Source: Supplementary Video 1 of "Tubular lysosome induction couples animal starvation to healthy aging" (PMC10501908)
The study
The authors examine tubular lysosomes in the worm gut. Earlier fly work had linked the small VCP-interacting protein (SVIP) to these lysosomes in muscle, so they made worms that over-express a codon-optimised Drosophila SVIP (dSVIP) in the gut (ges-1 promoter) and followed lifespan and movement with age.

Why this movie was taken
It is a representative example from the thrashing assay, in which worms are placed in a drop of M9 buffer on an agar plate and body thrashes are counted over 1 min. Two hermaphrodite adults at day 7 of adulthood share one field: one wild type (label "WT", blue) and one over-expressing dSVIP in the gut (label "SVIP-OE", magenta). The image is greyscale transmitted light with no fluorescent marker; the coloured text only identifies the worms. The labels are present in the first frame but not the last, where the caption "Day 7 adults" appears. Frame interval, playback speed and scale are not given; many frames are duplicates.

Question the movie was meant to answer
How do the thrashing movements of the two day 7 worms compare?

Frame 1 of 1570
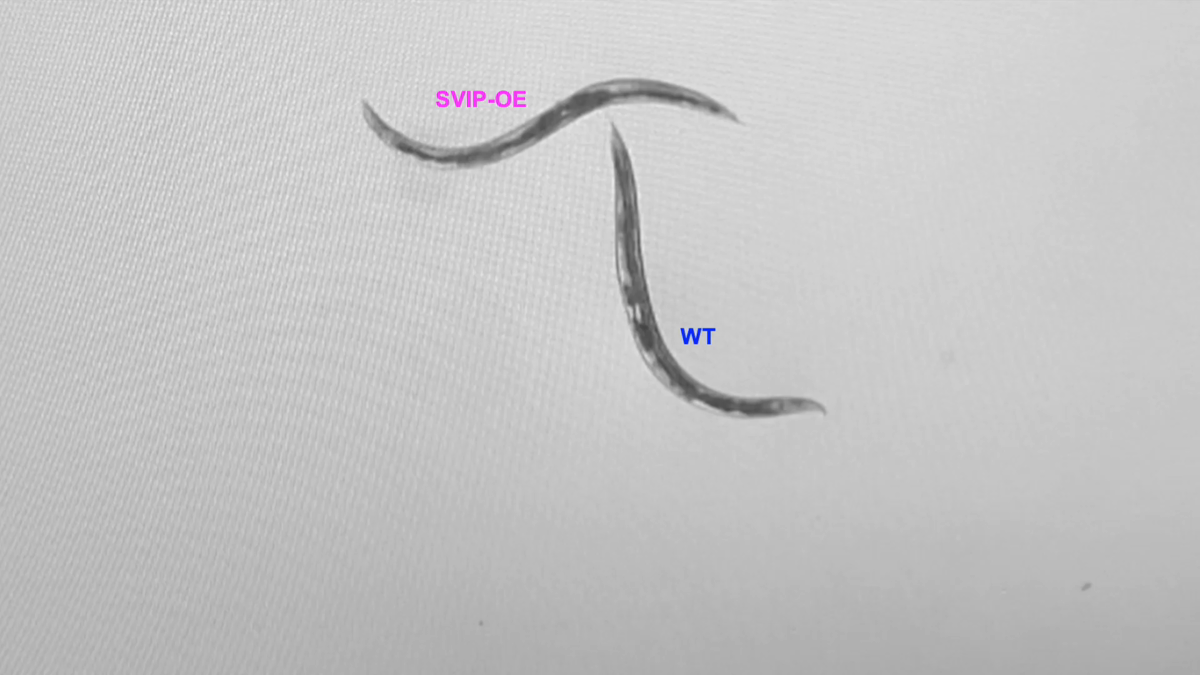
Two day 7 adult hermaphrodites are suspended in buffer, where movement depends on the whole neuromuscular system. Motor neurons excite body-wall muscle on one side while inhibitory GABA neurons relax the other. The cuticle and pressurised body cavity turn these alternating contractions into bends, and stretch feedback helps pass each bend along the body. Young adults in liquid typically thrash at roughly two cycles per second with C-shaped bends, and the rate falls as muscle and neuromuscular transmission decline with age.

The comparison tests whether a change confined to the gut alters that decline. The dSVIP is made in intestinal cells, seen in both animals as the dark, granule-rich core along most of the body, so any benefit to muscle or nerve would have to act indirectly, perhaps through lysosomal nutrient handling or gut-derived signals.

At this instant, the SVIP-OE worm holds two opposite bends in a shallow S, while the wild type has one broad bend and a straighter remainder. Both therefore have asymmetric body curvature, and neither looks grossly collapsed. One posture cannot reveal thrashing rate: either worm could be in mid-stroke or pausing, and lysosome shape cannot be seen here.

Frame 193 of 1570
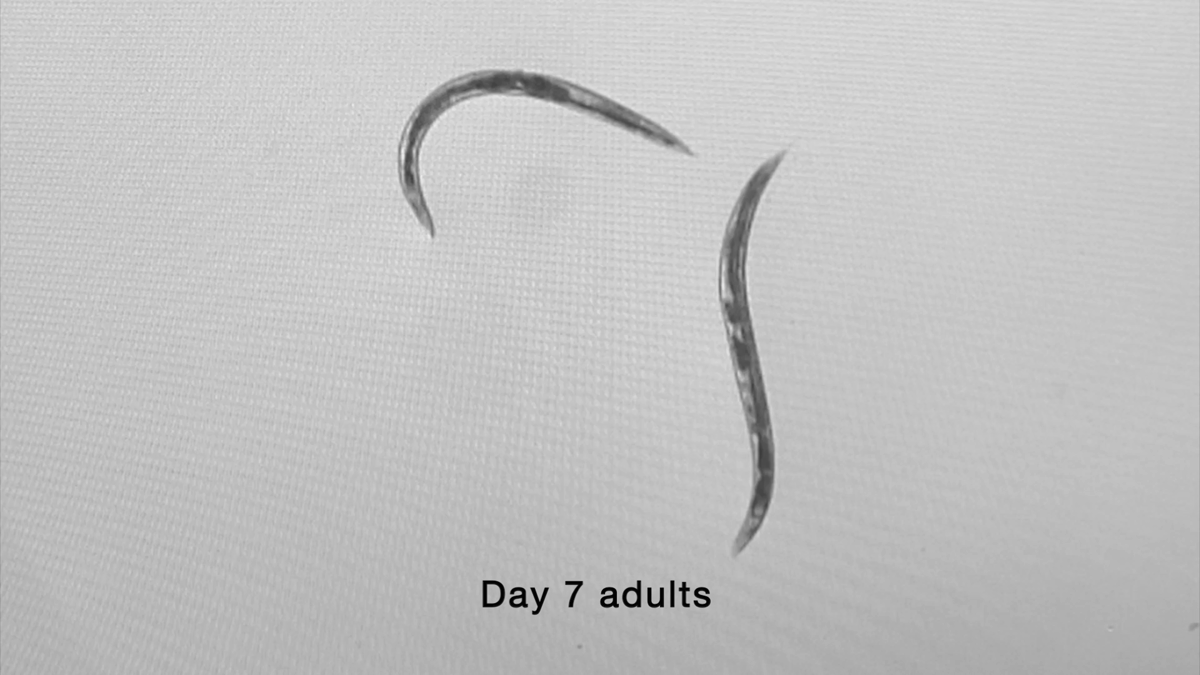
The SVIP-OE worm's motor circuit is switching contraction between dorsal and ventral muscle more than twice as often as the wild type's. Once the held title image dissolves into live swimming, SVIP-OE completes six to seven regular cycles of about 21 frames each. New bends start at the end farther from its neighbour, probably the head, and run to the other end, so the body passes repeatedly between S shapes and arches. It ends here with that head end hooked over.

The wild type completes about two and a half to three cycles. It folds into a tight C and stays nearly closed for roughly a whole SVIP-OE cycle, then bends the opposite way and reaches its present shallow S. The deep fold argues against severe loss of muscle force, so slower handover of excitation between the two sides is a better guess. Its new bends also start at the end farther from its neighbour, so the near end that brushes SVIP-OE is probably its tail.

The initial stillness is a held image, not a behavioural pause. This is a clear rate difference between two animals over one short stretch, and any gut-to-muscle or gut-to-nerve effect remains an inference that needs counts from many worms.

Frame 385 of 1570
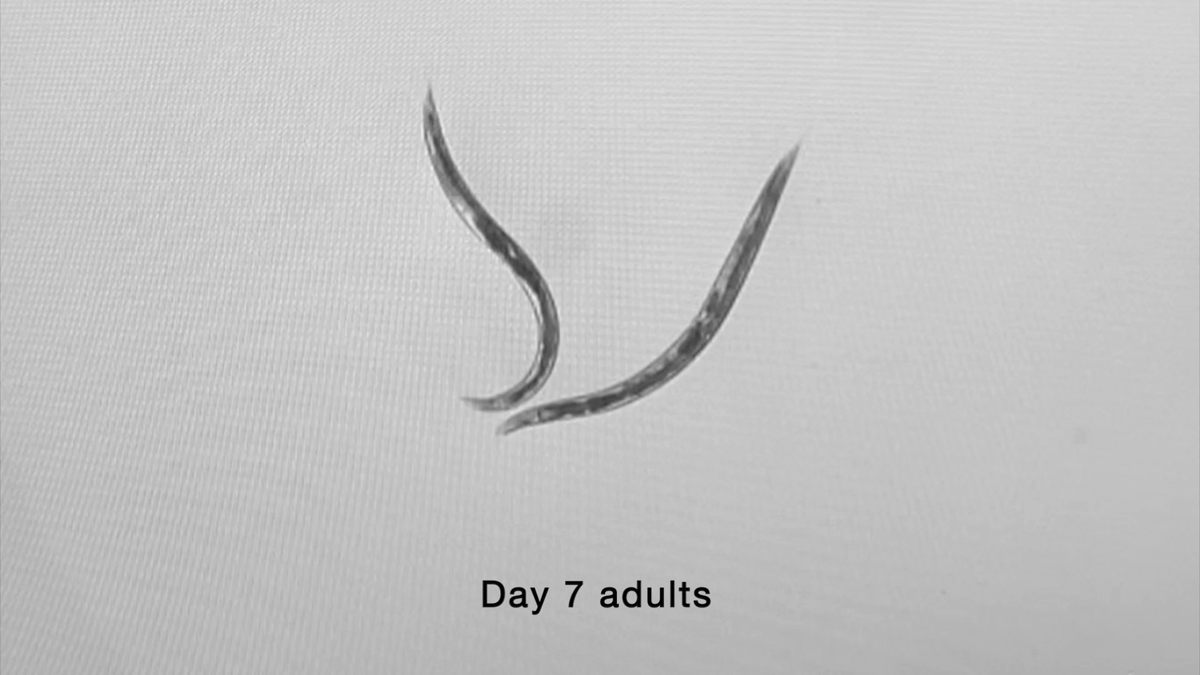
The SVIP-OE worm interrupts its fast rhythm with a deep turn, and this brings the two worms level. Its head curls into a tight hook, the bend spreads down the body until the animal is almost coiled, and the rest of it slips partly out of view. Muscle on one side therefore stays shortened for about 45 frames, roughly two of its normal cycles. The head then swings back and regular strokes resume at about 23 frames per cycle, passing through S shapes and arches to the present S with a strongly hooked end. This looks like a steering turn rather than fatigue, because the rhythm returns almost at its earlier speed.

The wild type swims steadily, each bend starting at its head end and running to the tail. It completes about five to five and a half cycles of roughly 37 frames, faster and more even than before, with moderate bends on both sides. Its neuromuscular system can thus sustain a regular rhythm at day 7.

The stroke totals are almost equal here, even though SVIP-OE is quicker whenever it is actually stroking. Rate counts therefore mix stroke frequency with time spent turning. The head ends of the two worms meet as this stretch closes.

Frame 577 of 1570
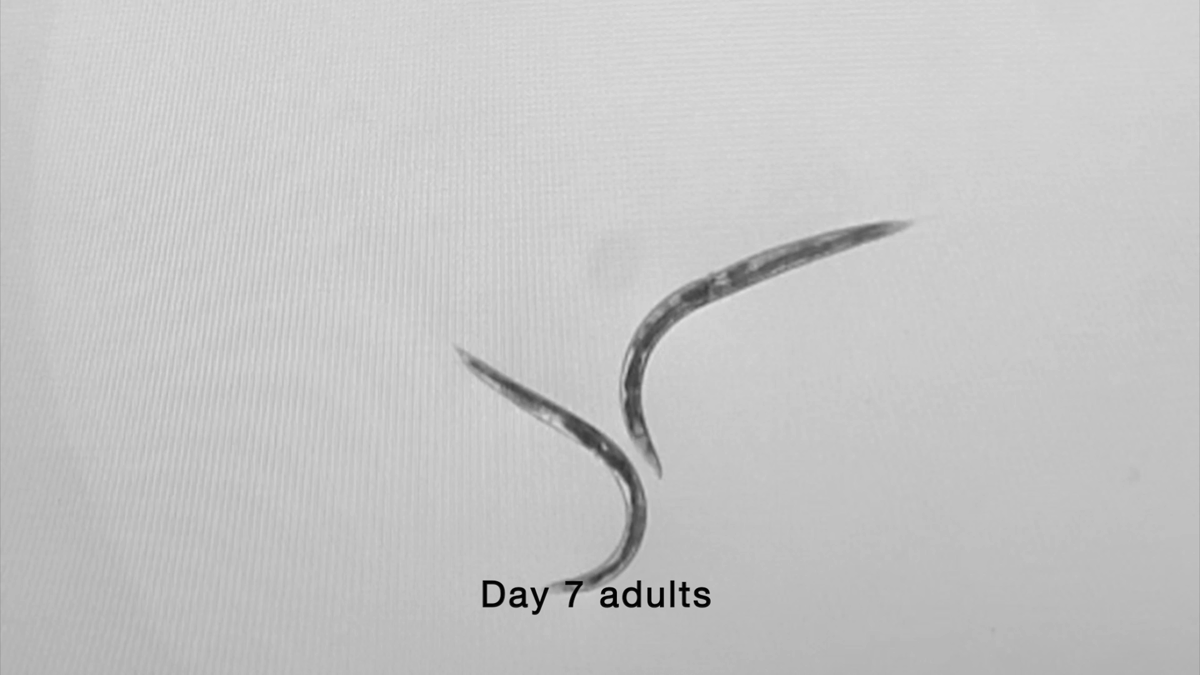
The wild type's swimming slows sharply while the SVIP-OE worm keeps stroking. The wild type makes only about two slow cycles: its head half bends gradually to one side, stays there, and comes back, while its tail half stays almost straight. Bends that earlier travelled the whole body now fade behind the middle, so excitation is either weaker or no longer passed on to the rear muscle. It ends with the head half curved and the outer, tail half straight.

The SVIP-OE worm completes about five cycles, with bends running from its head end to its tail. It pauses mainly when it folds into a deep J around the wild type's head, then swings back. Deep bends on both sides show that its muscle still shortens strongly.

The heads of the two worms lie against each other for much of this interval, and contact excites touch neurons that can interrupt or redirect swimming. Contact may thus account for part of the wild type's slowing, yet SVIP-OE meets the same contact and loses less of its rhythm. The rate difference is clear here, but contact clouds its cause.

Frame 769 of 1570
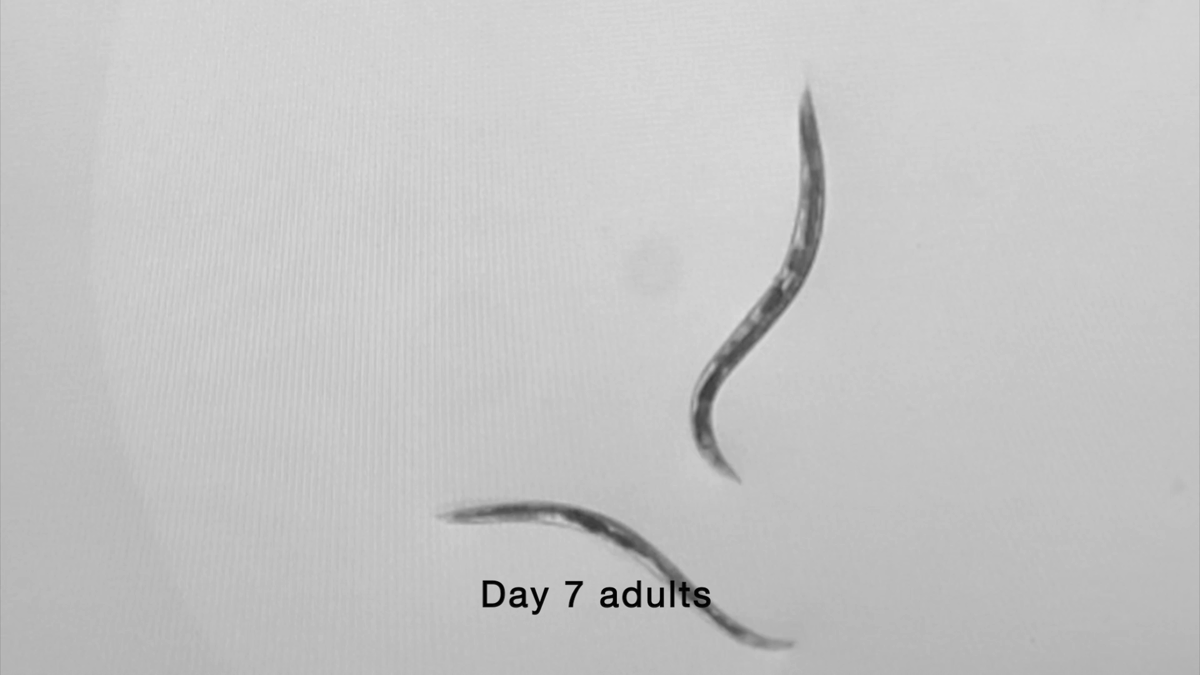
The wild type stops stroking and holds one bend for about 110 frames, roughly five SVIP-OE cycles. Muscle on one side of its mid-body stays shortened while only the head tip flexes, so the animal is not paralysed. Young wild-type worms also pause briefly in a bent posture between bouts of swimming (PMC7478975), so a pause alone is not proof of ageing. Its head lies beside or against SVIP-OE during much of the hold, and contact may help cause it.

When the wild type moves again, the order of its bends is reversed: they begin at the outer, tail end and run toward the head, carrying the body through a broad C and then an S. This is the pattern of backward swimming, driven by a different set of command neurons and motor neurons from forward swimming.

The SVIP-OE worm completes about seven cycles. Its early strokes are slowed by deep hooks, then both halves swap sides regularly every 22 frames or so, with bends travelling from head to tail. The worms have separated by the end, so contact cannot explain the latest strokes. The rate gap is large here, mostly because the wild type paused.

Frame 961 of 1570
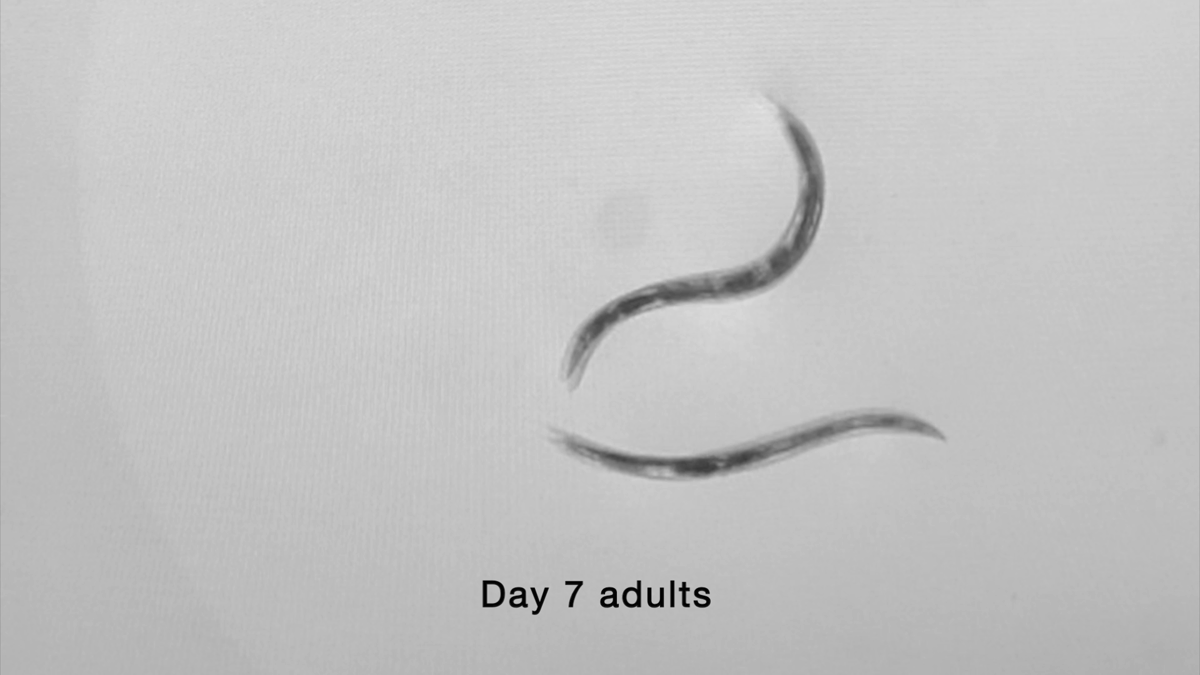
Each worm can still be followed without its label, because the pair only touch and never cross, and each gut keeps its own pattern of dark and pale patches. The worm making the deep C bends is the wild type. It first finishes swimming backward, with bends running from tail to head, then returns to forward swimming with the head end nearer SVIP-OE leading. It completes about two and a half cycles. Twice it curls into a nearly closed C on the same side and stays near full contraction before the head swings over, so its muscle is strong but its alternation is slow.

The SVIP-OE worm completes about five cycles, but less regularly than before. It strokes quickly at first, then lingers in a hooked S with only gradual change, and afterwards passes through broad U bends and a nearly straight form. Its head half does most of the work, while the tail half bends little, as if the travelling wave fades on the way back. Weaker drive to rear muscle or a brief lull could explain this.

SVIP-OE is still about twice as fast, even during its own slower spell.

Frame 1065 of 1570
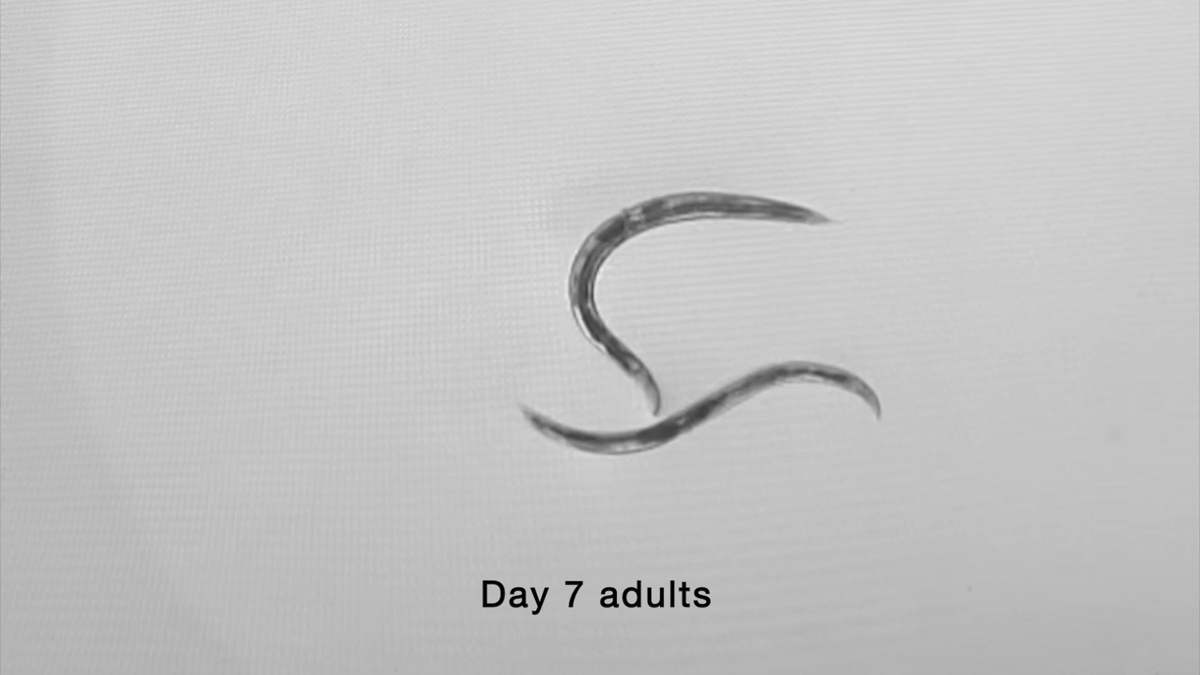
The wild type swims forward with deep, slow strokes: it curls into a tight C, its head end beside SVIP-OE reverses first, and the new bend spreads back until it forms an equally deep C on the opposite side, about one and a half cycles in all. Muscle on both sides can therefore shorten strongly.

The SVIP-OE worm completes about two cycles and then changes direction. After several head-first bends, its near end, which is the tail, bends first. That bend spreads forward along the body into a high arch, the order expected for a backward stroke. The tail then bends back while the arch lies in the head half.

The reversal starts just as the wild type's head swings toward SVIP-OE, and the head touches its tail half once the arch has formed. Because the tail-first bend begins slightly before clear contact, touch can prolong it but may not have triggered it; water pushed by the neighbour is another possibility. SVIP-OE holds the arch for several samples during contact, which costs it strokes. The two rhythms differ less here than before.

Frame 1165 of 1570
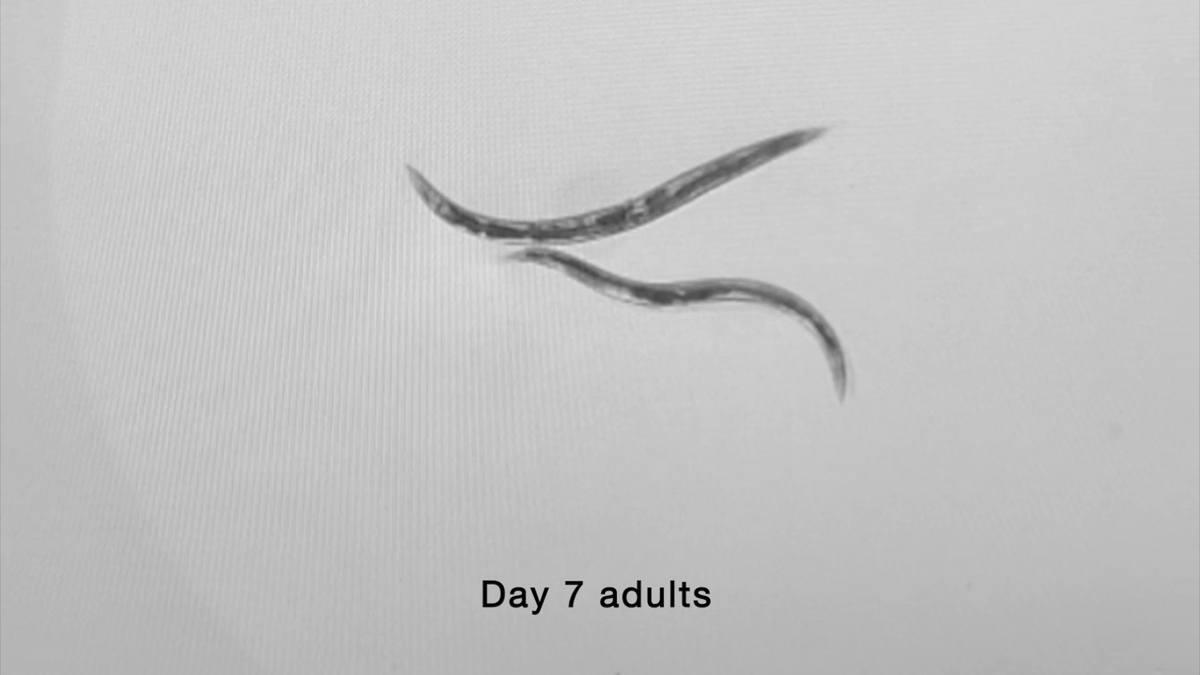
The SVIP-OE worm, the slimmer one, makes a sharp turn. Its head, the end farther from the wild type, curls into a tight hook, and the bend runs back until the body is almost closed. The head flicks out and curls in again before the worm opens. Its mid-body stays bent to one side throughout, so muscle on that side remains shortened while the head steers. Following its backward stroke, this resembles the reversal and sharp omega turn of crawling worms, in which a backward escape is often coupled to a deep turn (PMC6062986).

The wild type keeps swimming forward with shallow to moderate bends that start at its head end. It completes about two cycles, while SVIP-OE's head also switches sides only about four times. The turn has therefore cost SVIP-OE its rate advantage in this stretch.

Bend depth has swapped between the worms, so it follows what each animal is doing and is a poor guide to genotype. Neither visibly tires. The pair touch again as SVIP-OE opens out into an S.

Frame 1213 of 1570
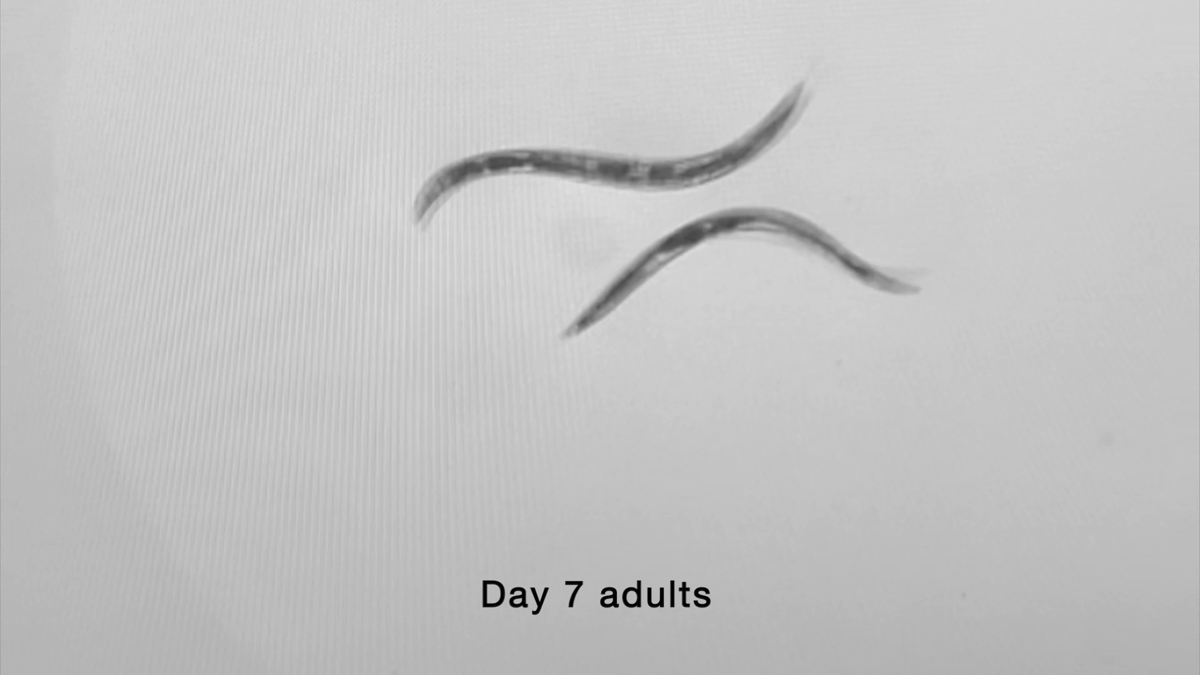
The two worms now clearly differ in rhythm. The wild type makes about one slow half-stroke: muscle along one side shortens progressively until its shallow curve becomes a deep U, then its head end lets go and bends the opposite way, and the reversal spreads back, leaving the S seen now. Over the same time the SVIP-OE worm completes almost two and a half cycles with shallower bends, each starting at its outer end, the head, and travelling to the tail.

The wild type's muscle can still contract strongly, so its slowness more probably lies in how quickly its circuit hands excitation between dorsal and ventral sides, although slow muscle relaxation or a brief pause could look the same. The SVIP-OE worm has come out of its turn straight into a fast, regular rhythm, about 20 frames per cycle, so turning did not exhaust it.

The gap fits a benefit of gut dSVIP to movement, but two animals cannot show that dSVIP is the cause.

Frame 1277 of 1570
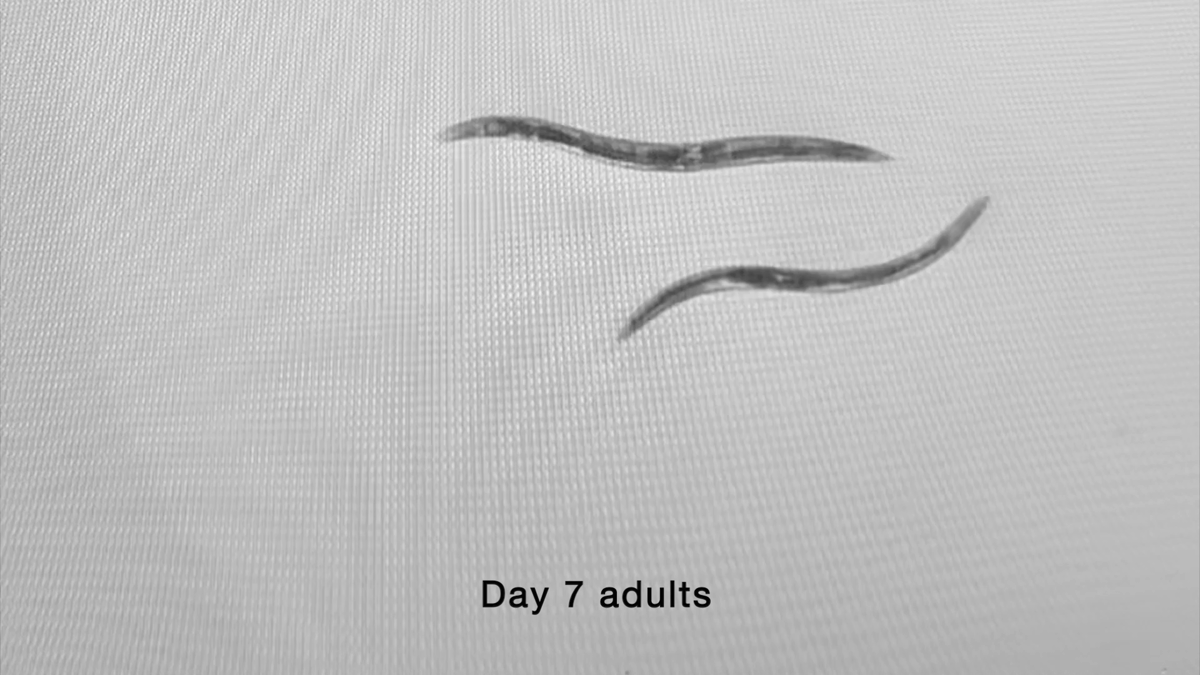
The rhythm difference persists. The SVIP-OE worm alternates between near mirror-image S shapes and completes just over three cycles, about 20 frames each. Its motor circuit is switching dorsal and ventral excitation quickly and regularly, with a short, steady delay from head to tail.

The wild type completes only about one and a half cycles. Its S becomes an arch, then its head end, farther from the neighbour, reverses first and the bend spreads into a U. That U flattens into an almost straight body, and the next bends are only shallow. The shallower strokes could reflect weaker drive or a brief lull, but its earlier deep bends argue against lasting loss of muscle force. The worms touch briefly early on and then move apart, so contact does not readily explain the continued shallow strokes.

Both animals share the same drop of buffer, so temperature and fluid cannot account for the gap. The faster animal is the one over-expressing dSVIP in its gut.

